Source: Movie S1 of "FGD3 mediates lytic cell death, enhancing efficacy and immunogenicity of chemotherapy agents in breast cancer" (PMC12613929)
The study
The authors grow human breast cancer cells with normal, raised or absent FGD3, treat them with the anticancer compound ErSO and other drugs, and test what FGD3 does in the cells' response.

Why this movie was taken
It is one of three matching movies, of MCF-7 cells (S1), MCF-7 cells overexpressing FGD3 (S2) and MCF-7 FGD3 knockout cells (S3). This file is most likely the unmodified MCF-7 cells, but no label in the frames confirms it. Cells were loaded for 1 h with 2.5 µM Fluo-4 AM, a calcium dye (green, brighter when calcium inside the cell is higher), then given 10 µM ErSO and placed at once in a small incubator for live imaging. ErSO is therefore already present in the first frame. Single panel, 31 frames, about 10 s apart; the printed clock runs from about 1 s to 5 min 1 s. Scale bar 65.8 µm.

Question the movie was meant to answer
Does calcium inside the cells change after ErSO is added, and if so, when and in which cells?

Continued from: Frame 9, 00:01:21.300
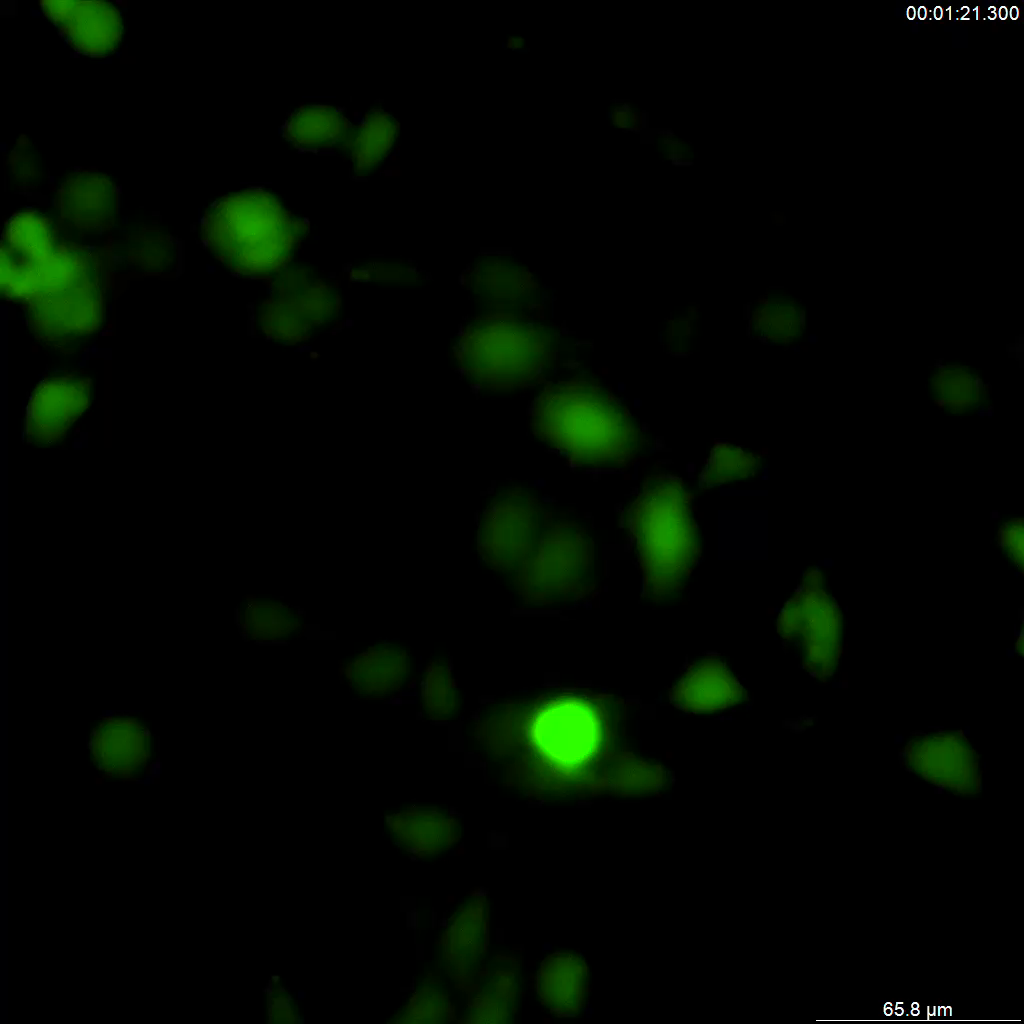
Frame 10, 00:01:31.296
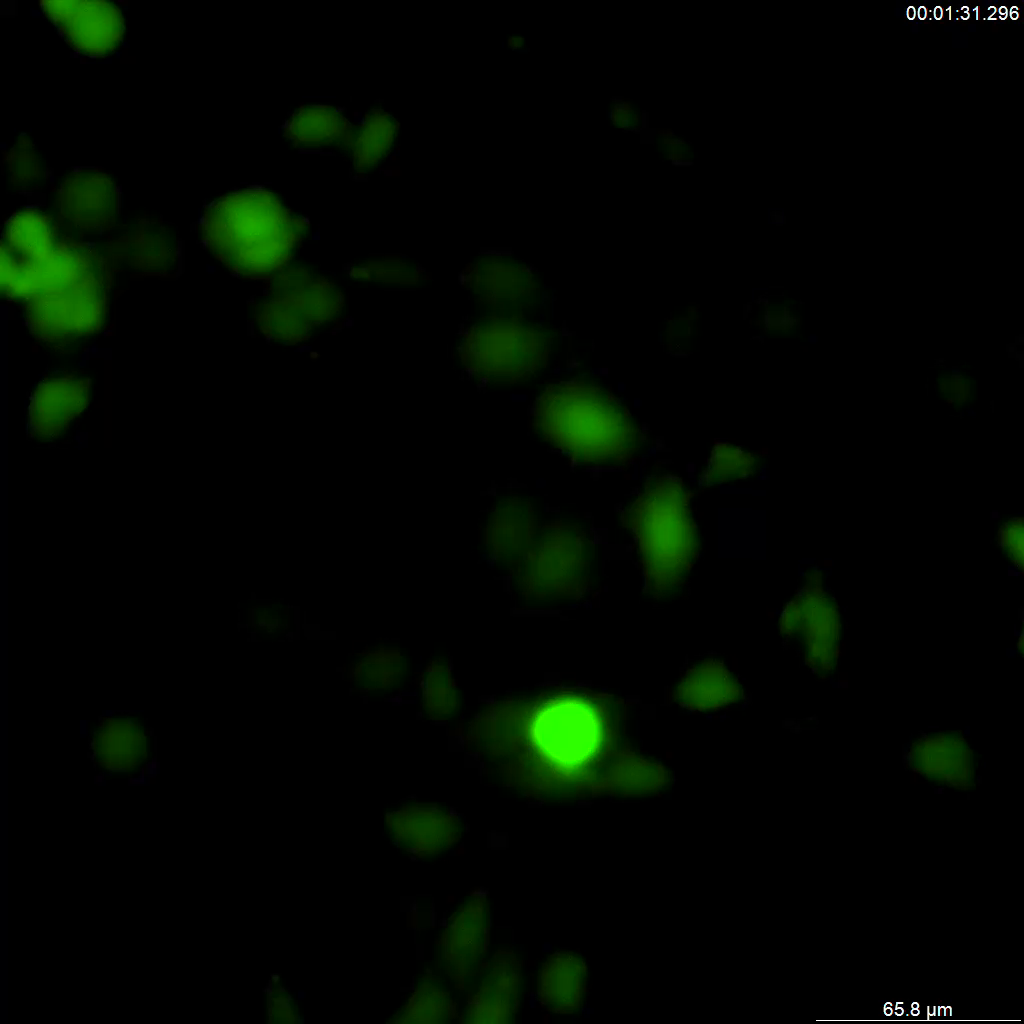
Recovery is spreading and now outweighs recruitment: in more cells, calcium clearance by SERCA and the plasma-membrane pumps exceeds supply. The two cells toward the right edge and the cell left of the central pair, already falling 10 s ago, drop to barely visible patches in Fluo-4. The pair's left member fades further ahead of its partner, and the small cell left of the rounded one, the isolated round cell farther left and the cell above the central bright oval also dim. The triangular and kidney-shaped cells now fall quickly too, each losing about a quarter of their signal in 10 s.

The central oval holds best among the bright central cells, its elongated neighbour dims modestly, and the upper-left clusters and the cell at the top-left edge still brighten, so bleaching alone cannot explain the losses. These cells may have fuller stores, continuing entry or slower clearance, but more dye would also keep them visible longer. A few late cells, such as the elongated ones at the bottom, are still slightly brightening. The angular cell has not reappeared, so there is no second rise to exclude dye leakage.

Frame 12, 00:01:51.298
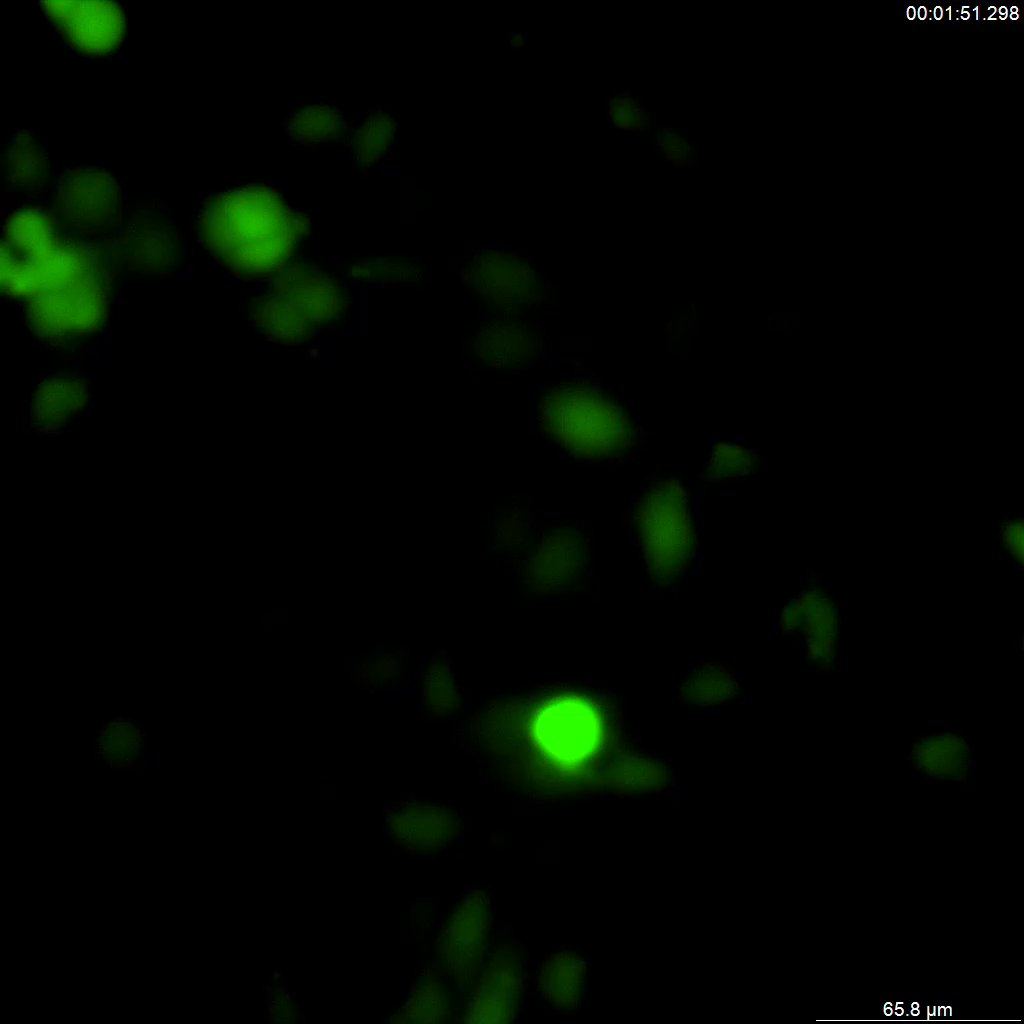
Calcium recovery now reaches cells that had been holding, so their plateaus were longer transients rather than a separate, sustained response. The triangular cell loses more than half its Fluo-4 signal over 20 s, while the central oval, its elongated neighbour and the kidney-shaped cell each lose a quarter to a third or slightly more. Early recoverers are finishing: the two cells toward the right edge and the one left of the central pair are at or below detection, and the pair's left member nearly so.

The large upper-left cluster and the cell at the top-left edge are still brightening, and a few faint cells nearby and at the top do the same. This might reflect continued entry or slower clearance, though a focus tilt could contribute. Tilt cannot explain two touching cells above the central oval: the lower fades sharply to match the upper, which stays nearly steady. Clearance by SERCA and plasma-membrane pumps therefore probably gains on supply cell by cell. The rounded cell's clipped core tells us nothing new, and no cell clearly swells or lyses.

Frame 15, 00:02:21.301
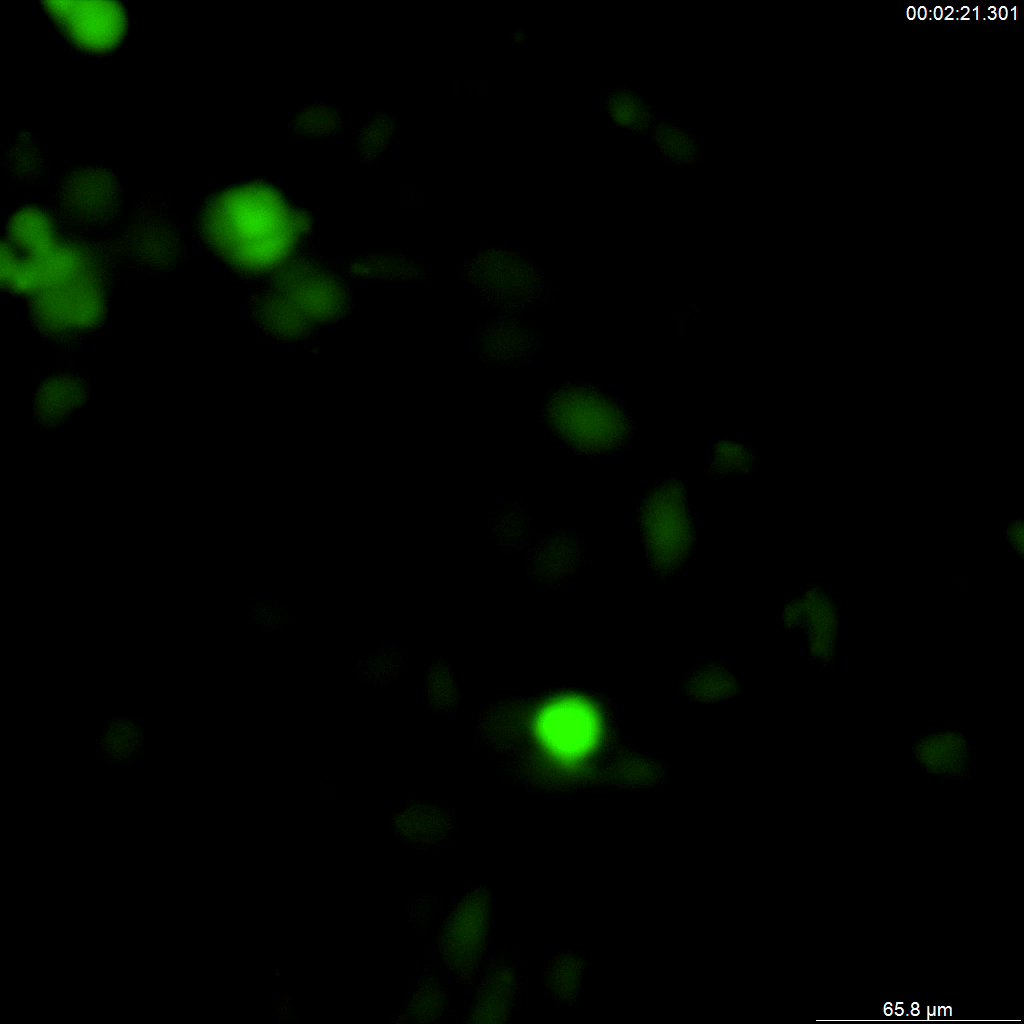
Calcium clearance still dominates, and the decline is now widespread, while a small group of cells keeps rising. The central pair's right member, which held while its partner faded, now falls steadily in Fluo-4 to a dim patch over 30 s, suggesting a similar transient running later. The upper of the two touching cells above the central oval also fades, so its hold was temporary. The central oval, its elongated neighbour and the cells flanking the rounded one decline, probably as SERCA and plasma-membrane pumps outpace weakening release; bleaching or dye loss could add to this fall. The left-edge cluster has also turned and loses about a quarter of its signal.

The large upper-left cluster and the cell at the top-left edge, by contrast, still brighten, consistent with continued calcium supply. Two neighbouring cells near the top, first visible at about 1:00, also keep brightening, so their rises last over a minute where others took under one. Another pair near the top dims meanwhile, making the focus tilt I raised earlier a less likely explanation. No cell clearly swells or lyses.

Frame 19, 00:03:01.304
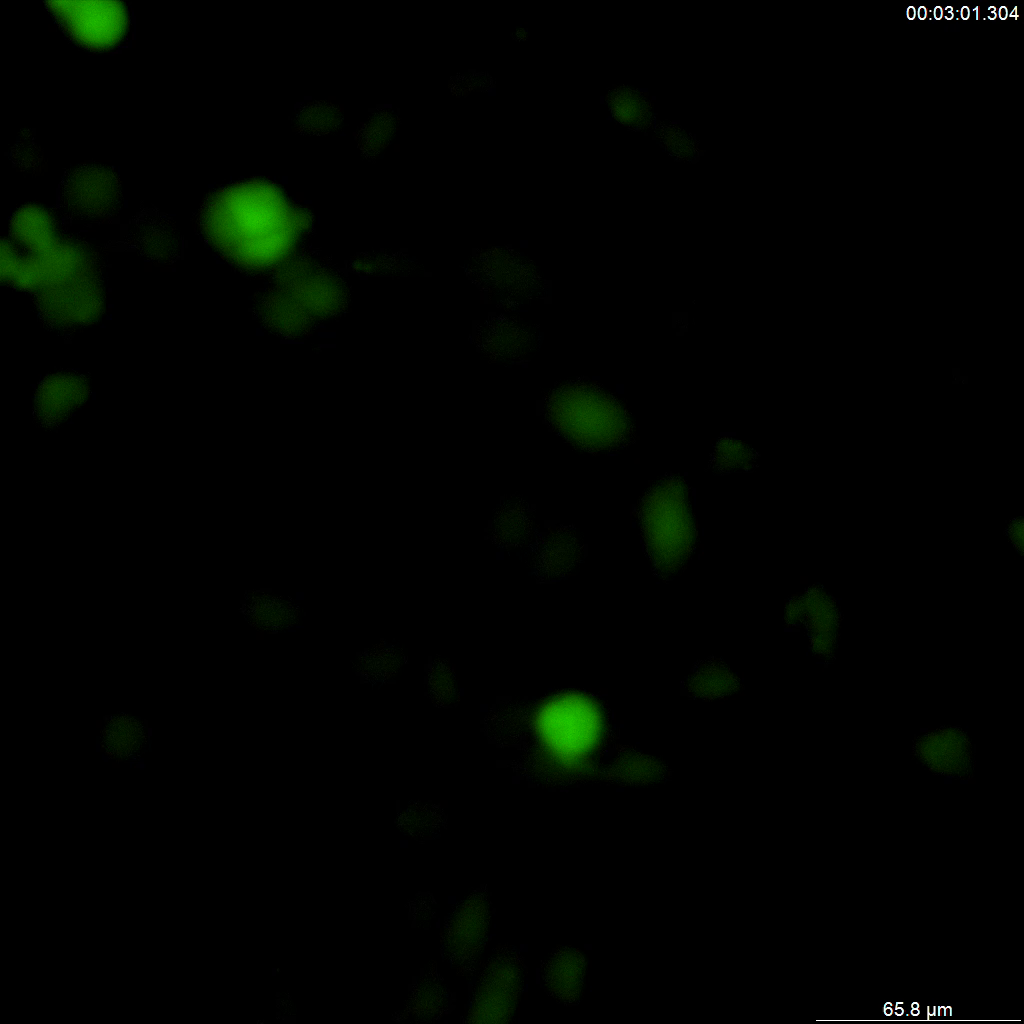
Calcium is still falling in most cells, but the decline is losing pace and the first fresh rises appear, suggesting that some stores can release calcium again or that entry has resumed. The cell left of the central pair, lost from view by about 1:51, returns in Fluo-4 mainly in the last 10–20 s, and the pair's left member regains a little after its low near 2:21. These second rises are weak, but they show the cells kept dye, so their earlier falls were mostly clearance rather than leakage. The angular cell has still not returned.

The upper-left clusters and the cell at the top-left edge, the last to peak, have now turned: the left-edge cluster loses about a third of its signal and the other two about a tenth, so their long rise was also a transient. The rounded cell's core has come off its ceiling and dims until about 2:50, then nearly levels, its first measurable decline; falling calcium, bleaching or dye loss could explain it. At the bottom, one elongated cell brightens while its neighbour fades, so a lamp change cannot explain both. The central oval and its elongated neighbour have stopped falling, suggesting that supply and clearance are close to balance. No clear swelling or lysis appears.

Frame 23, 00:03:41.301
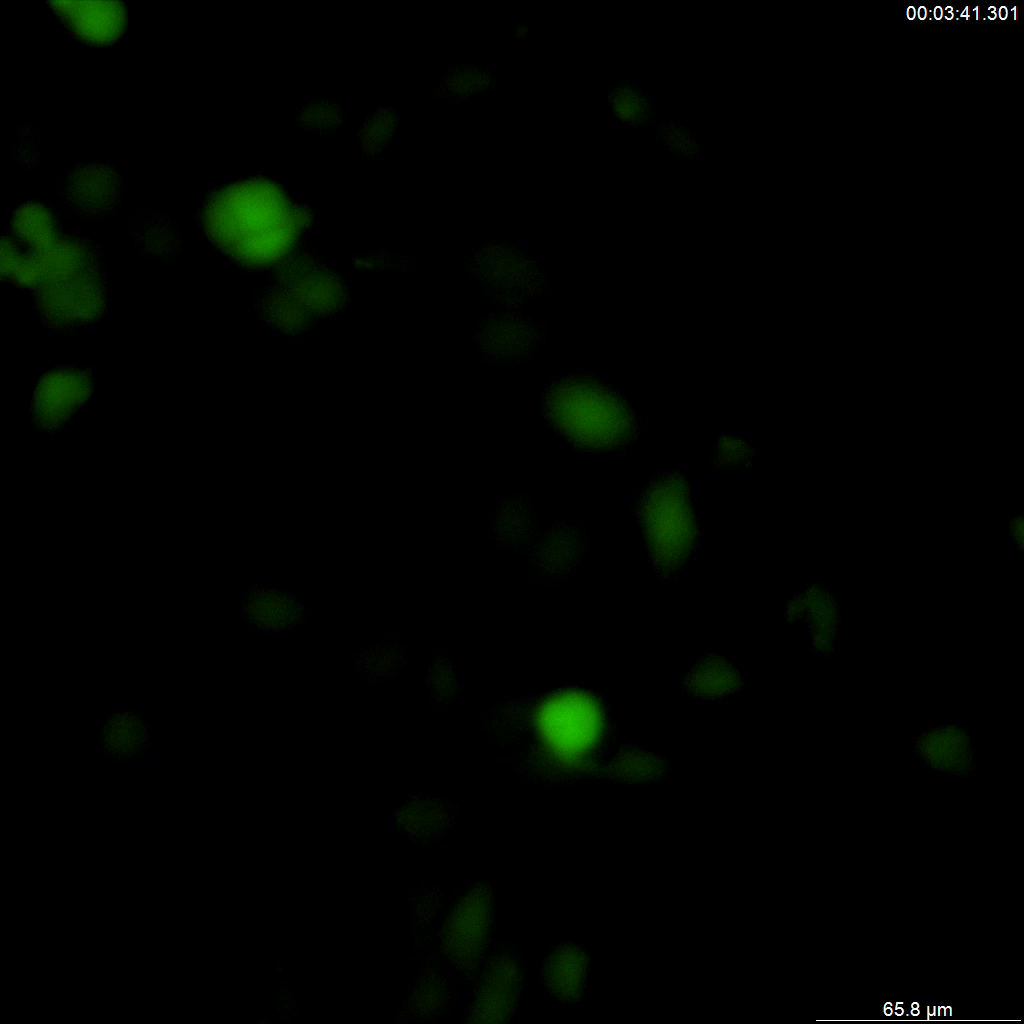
Calcium supply is again overtaking clearance in scattered cells, so the second phase is widening beyond the few cells that led it. The triangular cell, which had been falling around 1:51, now regains Fluo-4 signal. The cell just below the left-edge cluster gains nearly half again over the 40 s, the cell left of the central pair keeps rising, and the central oval climbs slowly by about a fifth. The upper elongated cell at the bottom and the round cell to its right also strengthen. A cell near the top, undetected until after 2:30, becomes distinct mainly after 3:21; as far as the dye shows, this is a first response, delayed by more than two minutes.

Partly refilled stores releasing again through IP3 receptors, or store-operated entry, could drive the slow second rises; one repeat is too little to call them oscillations. Meanwhile the large upper-left cluster loses about a fifth of its signal, the cell at the top-left edge about a third, and the kidney-shaped cell dims slightly, so a brighter lamp cannot explain the gains. Bleaching could contribute to these falls. The rounded cell stays nearly level, and the fuller outlines of brightening cells are not evidence of swelling.

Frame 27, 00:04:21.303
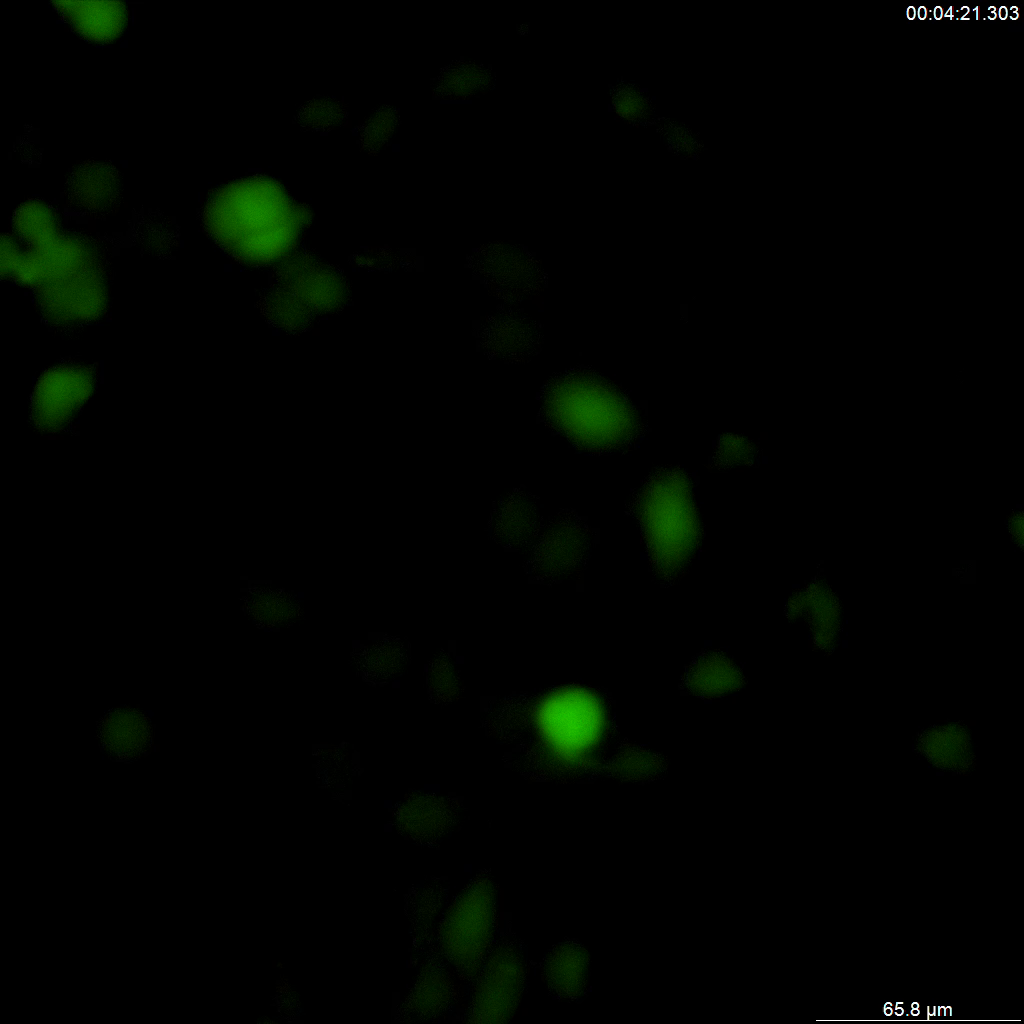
Second-phase calcium signals are now starting and ending at different times, so this phase also consists of separate single-cell courses. The cell left of the central pair, rising until 3:41, loses Fluo-4 signal progressively over the next 40 s. SERCA and plasma-membrane pumps have probably overtaken a brief supply there, either renewed release or entry.

More cells move the opposite way. The central oval's elongated neighbour gains almost a quarter, and the oval itself and the cell just below the left-edge cluster keep climbing slowly. The isolated round cell farther left, which dimmed around 1:31, brightens again, and so does the cell below and left of the rounded one. The elongated cells at the bottom keep gaining, and the central pair strengthens slightly. The large upper-left cluster and the cell at the top-left edge still decline. These opposed changes argue against a lamp change or bleaching as the sole cause, though a small focus shift could affect the faintest cells.

The rounded cell stays nearly level, suggesting that supply and clearance roughly balance there. The slow climbs could reflect store-operated entry or renewed release. Regular oscillations remain unproven, and no cell clearly swells or lyses.

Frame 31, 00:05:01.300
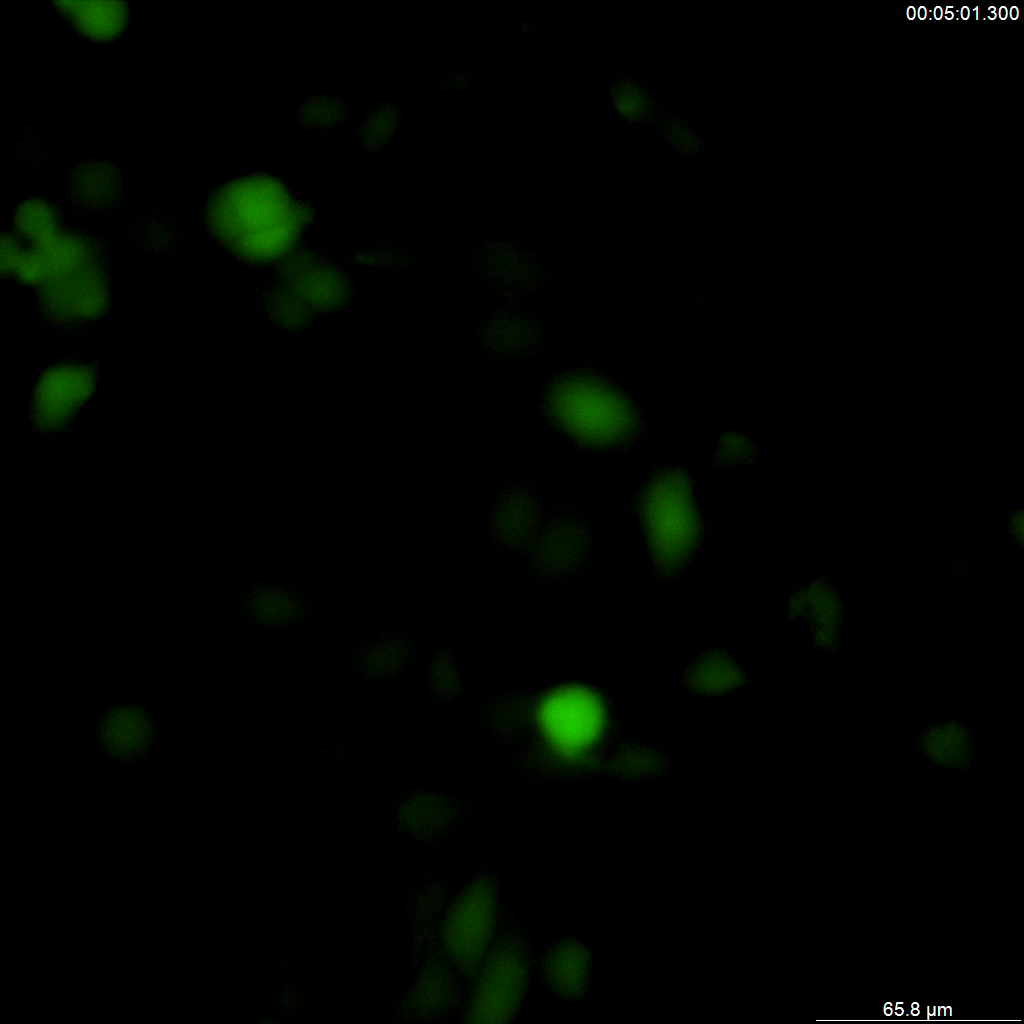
Calcium supply and clearance are now close to balance in many cells, with a slight net rise, while individual transients still start and end. The clearest fall is in a cell near the top edge, which loses Fluo-4 signal over about 30 s until only a trace remains. The two small cells below and left of it hold theirs, so SERCA and plasma-membrane pumps have probably overtaken release or entry in that cell alone; dye leakage remains possible.

The lower elongated cell at the bottom shows the clearest gain, about 60%, mostly in the last 20 s, which brings it back to its first peak. The cell left of the central pair has stopped falling and turns up slightly, and the pair's left member strengthens, perhaps through renewed release or store-operated entry. The central oval, upper-left clusters and rounded cell stay nearly level.

Over five minutes, calcium rose within about 10 s in the first responders, then followed cell-specific courses. Without a pre-drug or vehicle recording, ErSO is the likely but unproven trigger. No clear swelling or lysis appears, so any such step must come later.

